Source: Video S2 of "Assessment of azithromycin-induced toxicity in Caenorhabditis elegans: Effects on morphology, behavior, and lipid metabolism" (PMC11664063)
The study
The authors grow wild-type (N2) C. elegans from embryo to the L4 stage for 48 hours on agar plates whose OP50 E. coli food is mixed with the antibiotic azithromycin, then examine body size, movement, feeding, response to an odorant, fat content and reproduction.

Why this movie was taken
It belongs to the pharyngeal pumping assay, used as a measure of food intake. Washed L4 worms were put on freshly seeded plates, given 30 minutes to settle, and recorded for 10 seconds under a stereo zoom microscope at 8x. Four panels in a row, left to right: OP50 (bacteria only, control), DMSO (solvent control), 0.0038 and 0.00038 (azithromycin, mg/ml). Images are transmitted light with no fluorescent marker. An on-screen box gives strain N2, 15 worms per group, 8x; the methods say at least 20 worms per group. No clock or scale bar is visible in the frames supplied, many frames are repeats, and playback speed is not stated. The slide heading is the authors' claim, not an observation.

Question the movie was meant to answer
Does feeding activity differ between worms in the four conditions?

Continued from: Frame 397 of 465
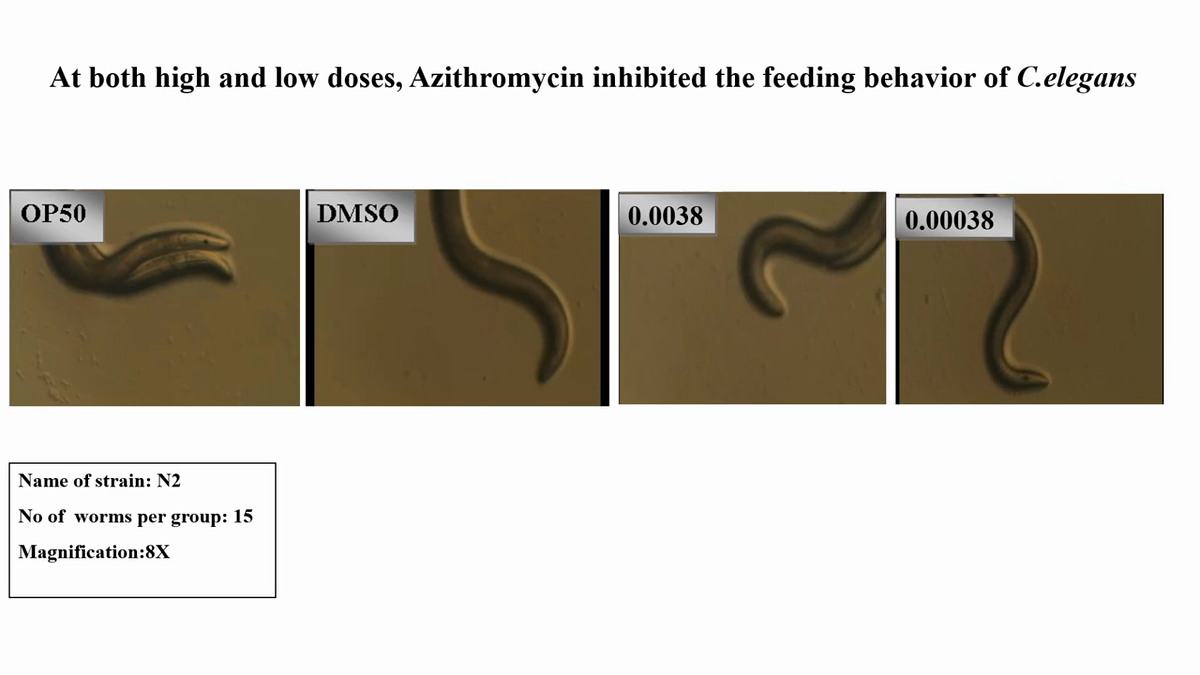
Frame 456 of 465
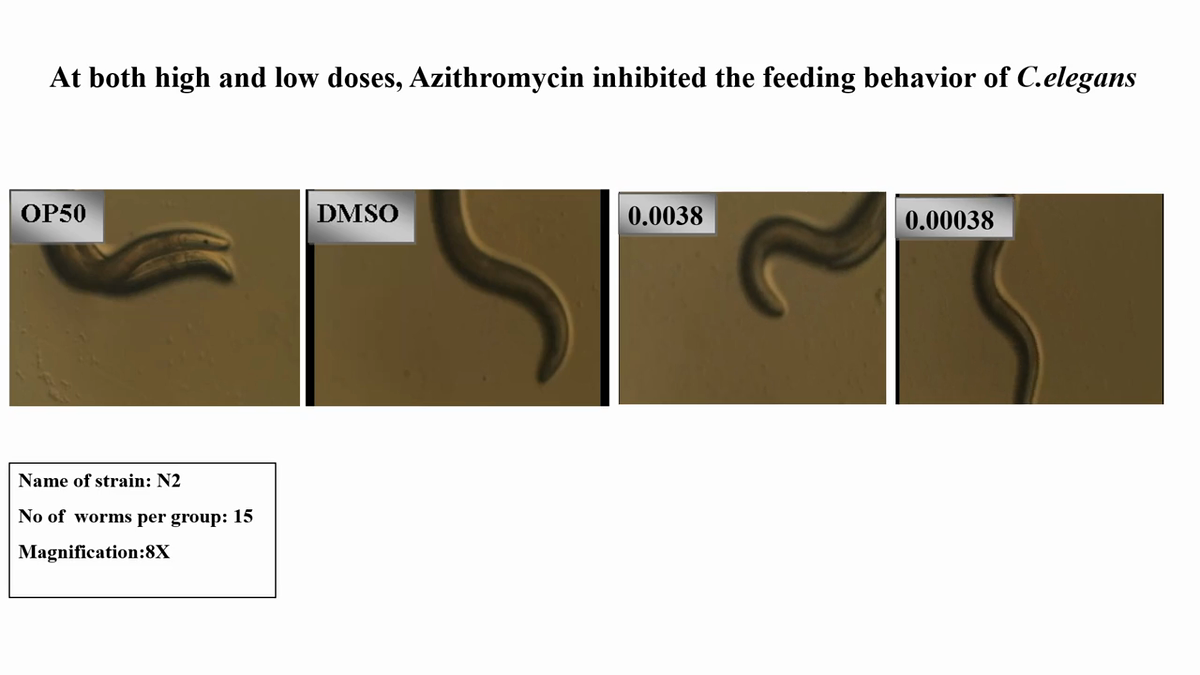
The 0.00038 azithromycin worm carries on with its forward wave. Its hooked head quickly opens out and extends ahead until the tip leaves the view early in the interval, and the sharp neck turn becomes a broad body bend as more body follows. The same turn then shifts tailward while the next, opposite bend comes into view behind the hidden head. A mark on the agar moves the same way, and it accounts for about half of the turn's total displacement and most of the sudden jump at the end, so the plate was probably repositioned. Against the mark, the turn still drifts steadily tailward by about one and a half body widths. The muscle wave is therefore probably still running backward, with more slip than before. A backward slide cannot be excluded with the head hidden.

With its head gone, this animal's pharynx cannot be scored. The other three hold their paused postures. So far the movie shows working body-wall muscle in every condition but no countable pumps, and it neither supports nor refutes the claimed feeding inhibition.

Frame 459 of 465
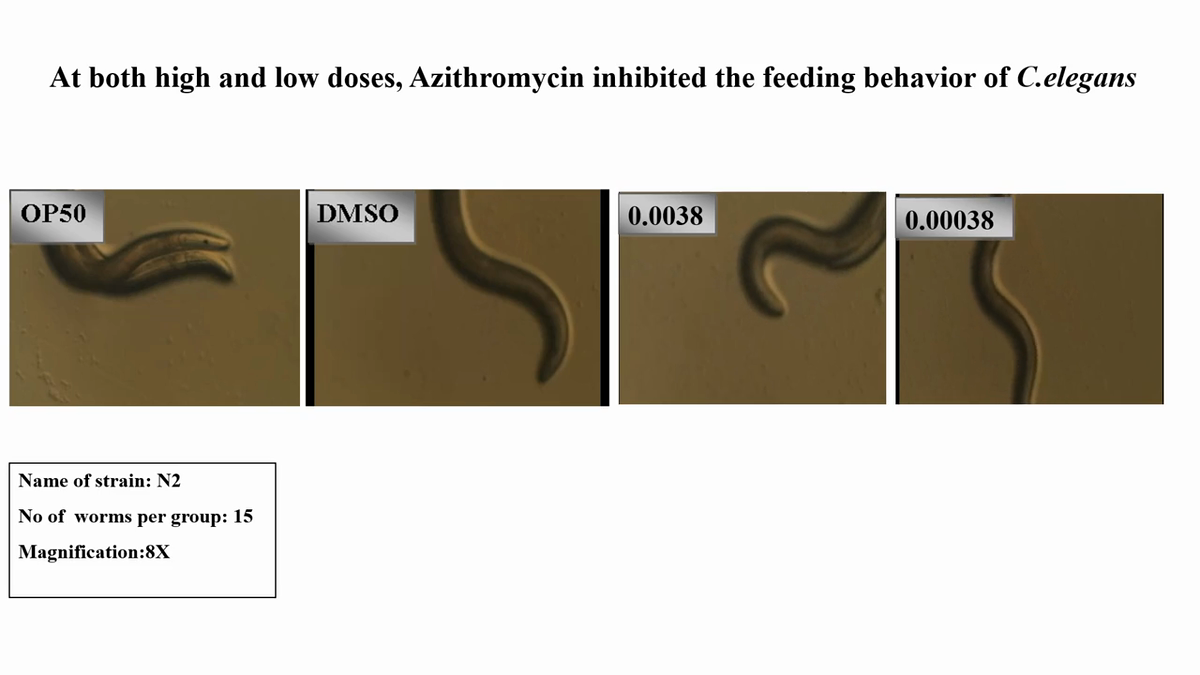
The 0.00038 azithromycin worm holds nearly the same S-shaped posture, with its muscle wave advancing very little, if at all. Both visible bends keep their depth and spacing. The body shifts only slightly sideways, and the part nearest the hidden head leans a little further toward the inside of its bend. That lean could be the opposing body-wall muscles continuing their half-wave, but it is too small to separate from a slight plate movement. The interval is only a few frames long, so this near-stillness is not evidence that the drug slows the wave, and it neither supports nor excludes the slip suggested earlier.

This animal's head is still out of view, so its pharynx cannot be scored, and the other three worms hold their paused postures. The evidence on feeding is therefore unchanged: no pump has been counted in any condition.

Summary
*C. elegans* feeds with a pharynx that sucks in bacteria and crushes them in the grinder, while separate neck and body-wall muscles bend the animal. In other work, MC neurons and serotonin speed pumping, and cholinergic and GABAergic motor neurons alternate body-wall contraction. This movie shows only the bending system clearly. The clips appear to play in turn, with no clock to convert frames to seconds. In the OP50 control, two heads side by side swing together and apart until frame 85. The DMSO worm then swings its head and passes bends tailward, reaching an S shape by frame 208. The 0.0038 worm starts at about frame 216, hooks its neck by 231, pushes forward, and makes the opposite half-wave by 337. The 0.00038 worm starts at about frame 345, hooks its head by 397, and its head leaves the view by 407. Both treated animals can therefore alternate neck muscles and propagate bends, which argues against gross paralysis.

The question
The movie does not answer it at all. Feeding activity means pumps per unit time, and no cycle can be followed in any animal. The dark spots in some heads show no countable rhythm. Long stillness is shared by the controls and is probably paused playback, so it is not inhibition. The clips hold only about 52, 39, 33 and 29 distinct images (OP50, DMSO, 0.0038, 0.00038). If each spans the stated 10 seconds, that is 3–5 images per second, too few to follow a normal 200 or more pumps per minute (PMC11427329). With one or two animals per condition and unknown speed, the movie neither supports nor refutes the heading. The group counts, if made from clearer recordings, would have to carry that claim. Stage also matters, because worms stop pumping in the quiescent period before the L4-to-adult molt (PMC7239488), so a shift in development could mimic inhibition. Another study reports that azithromycin raised pumping in its lifespan and aging experiments (PMC10683609), so the direction of effect may depend on stage and dose.

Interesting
First, the OP50 panel shows two tips with the same clear front region and darker tissue behind (frames 20–88). They are probably two heads; I favour two worms, with moderate to high confidence. The 0.0038 worm also has a tapered body along its rear (frames 284–337). Contact could alter behaviour and make either a poor example. Whole-body tracing would settle it.

Second, the treated worms grip better than the DMSO worm here: their bodies advance about 0.6–0.9 of the distance a bend travels along them, against about 0.2–0.4 in DMSO. The 0.0038 worm also bends more sharply (frames 255–272). Local moisture, bacterial film, contact or a simple turn could explain both; a drug effect is very uncertain. Blinded tracking of many worms on matched lawns, with calcium imaging of motor neurons and muscle, could test it.

Third, a dark spot lies one to one and a half body widths behind the tip in the OP50 (frame 20), DMSO (frame 184) and 0.00038 (frame 397) heads. Its similar place in three animals suggests shared anatomy, perhaps the anterior pharyngeal lumen, which opens with each pump, but rotation and focus also change its look. High-magnification, high-speed imaging with pharyngeal GFP, alongside electropharyngeograms, would identify it and measure pumping while the worm crawls.

